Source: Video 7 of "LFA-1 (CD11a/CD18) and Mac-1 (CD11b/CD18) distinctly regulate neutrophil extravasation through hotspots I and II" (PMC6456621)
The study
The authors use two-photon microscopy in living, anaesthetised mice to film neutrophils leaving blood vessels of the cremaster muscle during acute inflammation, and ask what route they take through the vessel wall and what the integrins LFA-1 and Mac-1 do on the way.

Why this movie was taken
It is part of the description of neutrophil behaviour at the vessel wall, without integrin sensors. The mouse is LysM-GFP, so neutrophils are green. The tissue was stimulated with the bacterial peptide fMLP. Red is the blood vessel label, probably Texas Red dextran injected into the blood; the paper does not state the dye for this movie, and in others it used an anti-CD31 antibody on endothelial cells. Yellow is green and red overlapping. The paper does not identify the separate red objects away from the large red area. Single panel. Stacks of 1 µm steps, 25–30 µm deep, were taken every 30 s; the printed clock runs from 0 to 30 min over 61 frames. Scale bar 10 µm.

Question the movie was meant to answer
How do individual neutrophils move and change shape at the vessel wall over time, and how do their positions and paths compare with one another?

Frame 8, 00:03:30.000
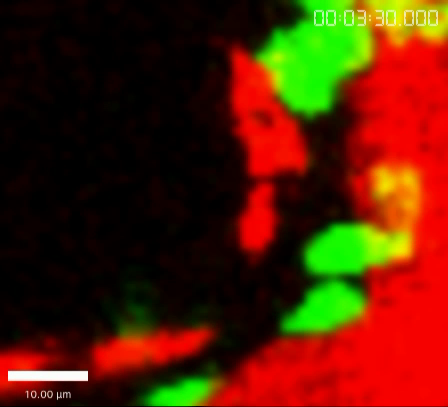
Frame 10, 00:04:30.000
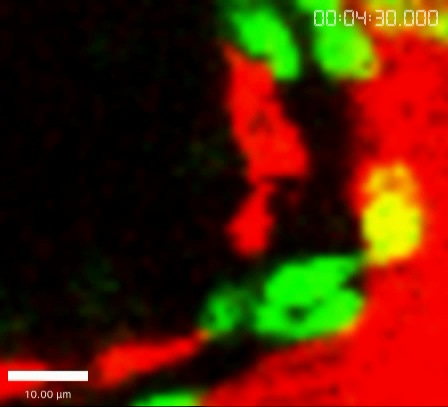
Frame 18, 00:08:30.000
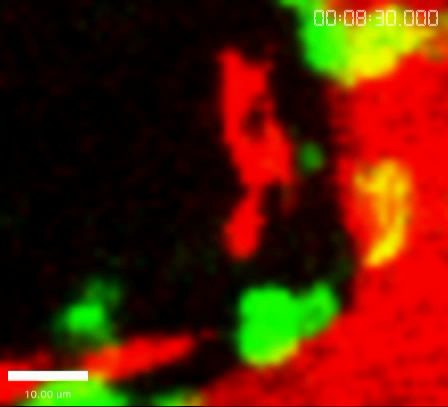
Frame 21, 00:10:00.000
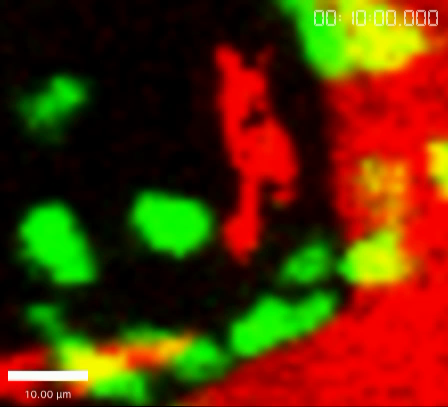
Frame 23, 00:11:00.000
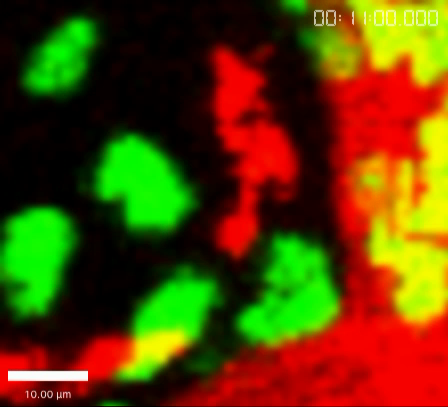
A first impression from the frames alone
A dim, mottled LysM-GFP object sits at the exit and outlasts several emigrating cells. Seen: a weak, grainy GFP signal about one cell long overlaps the vessel label just inside the exit from 2:30 to 30:00. The early tether (5:00-9:00), the 19:00-22:00 process and the 25:30-28:00 neck all converge on its lower end. It is still there after the first tether is gone (10:00), after two cells have left (25:30) and at 30:00. Inference: because it outlasts each departure, it cannot simply be one emigrant's trapped rear. It could be a long-arrested neutrophil, a queue that keeps refilling, or a dimmer LysM-positive macrophage or monocyte on the vessel that marks the exit. Established: LysM-GFP also labels monocytes and macrophages, and perivascular macrophages are linked to exit sites in other tissue.

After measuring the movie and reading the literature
Dim cell body recurs at an exit
At the one reused neutrophil exit examined, a dim, grainy green body is seen early and late but is missing in two frames between, so it is not shown to be one lasting marker cell and is more simply explained by ordinary neutrophils lodged in turn in the vessel wall.

Neutrophils leaving an inflamed venule often use the same gap one after another. In this movie the first reader noticed a dim, grainy green body just inside such a gap and argued that, because it outlasts several departing cells, it might be a special resident cell marking the exit. Three tests that would decide this are not possible here: single z-planes, a cell-type marker, and tracking through the time when bright cells cover the site.

The body is real. It covers about 24-42 µm2, roughly a cell, and its green is far above the vessel background. After correcting tissue drift it lies in the same place early and late, and the early tether and late neck join its lower end. It remains after the first tether has gone.

It is not seen throughout. From 15:00 to 17:30 bright cells cover the spot. At 18:00 and 18:30 the core is dark: 16 and 6, against 98-202 in uncovered earlier frames, with no signal within several pixels. From 19:00 a smaller, fainter body appears. That is one exit, two episodes and two dark frames. Against calling this a replacement, the later body itself almost vanishes for one frame at 20:00 and returns, the red label is slightly low in the dark frames, and neither area nor texture separates the two bodies. Two successive neutrophils are the likelier account, not a proven one.

Two comparisons favour ordinary neutrophils. The rear of the authors' cell (1) looks mottled over the vessel while its front outside is bright, although its brightness does not fall steadily. In Video 6 one dim body lies at the wall for eight minutes, is hidden twice by bright passers-by, and is followed by a bright cell outside and an empty site; it is smooth and untethered. So a dim body over the vessel need not be a dimmer cell type. Depth and thinness as the cause are inference.

A resident macrophage is not excluded, since no marker was used, but it would have to disappear for a minute; in TNF-stimulated cremaster fewer than a fifth of exit hotspots lay near macrophages. A shed fragment would be large for its kind.

The source paper prints part of this sequence in Fig. 3f and reports three cells leaving by one exit after a first elongated for over 20 minutes, plus neutrophils embedded in the wall. It does not mention the dim body or its gap. Long rear attachment and reused exits are well documented elsewhere. What remains is a small, ordinary detail of one exit; the raw stack at 15:00-19:00 would settle it.

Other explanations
(a) One neutrophil, or one trapped rear, present throughout (about 22%). For: same place, tether at the lower end in both episodes, and the frame 41 drop-out shows signal can fade and return. Against: two successive dark frames over the whole 41x25 px window, and a smaller, fainter body afterwards. It would have to shrink or slip under the bright rear just below.
(b) A resident LysM-GFP-low macrophage or monocyte (about 12%). For: dimmer than neutrophils; LysM-GFP also labels other myeloid cells (established); no marker was used, so it is not excluded. Against: a resident cell would have to disappear for a minute; in TNF-stimulated cremaster fewer than 20% of hotspots lay near perivascular macrophages, about 70% near mast cells (PMC9672103), a different stimulus.
(c) A shed GFP fragment (about 5%). For: fragments occur at adhesion sites and in the wall. Against: 24-42 µm2 is cell-sized; luminal fragments are described as about 2 µm in radius.
(d) Display, bleed-through or shadowing making the whole object (about 6%). For: clipped, rendered data with flicker. Against: 100-147 over background 1-3, cell-shaped, continuous with tethers. Shadowing may explain the grain and part of the drop-outs.

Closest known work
Nearest: PMC6456621 (source, opened): neutrophils embedded in the wall >20 min and leaving in turn by one exit. Same movie and event; left over is only that a dim body is visible at the exit, goes missing at 18:00-18:30 and is followed by a fainter one.
PMC9672103 (opened at passages): LysM-EGFP cremaster, sub-endothelial neutrophils, exit hotspots of more than 3 consecutive cells, mostly near mast cells. Differs: TNF, labelled pericytes and mast cells; no lodged body described in the passages read.
PMC13694715 (opened at passages): WT neutrophils attached to the exit about 12 min; Gpr84 knockouts leave long tails and fragments in the wall. Differs: genotype.
PMC10431918 (opened at passages): uropod trapped at the basolateral side, elongating before release.
PMC10407253 (opened at passages): first neutrophils prime a hotspot for a second wave through endothelial filopodia, in vitro.
PMC3448630, PMC8437435: search results only, not opened.

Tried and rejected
First registration script failed on an unsupported argument, rerun in a check. Red-green texture correlation was weak and uninformative. Frame-to-frame texture matching could not tell one body from two. Whole-frame focus loss or drift as the cause of the dark frames was judged unlikely from wall position and bright-cell saturation, though red is slightly low there. Saturation of cell (1)'s rear did not fall steadily. Total GFP could not be compared because bright cells are clipped. Depth and cell identity could not be tested.

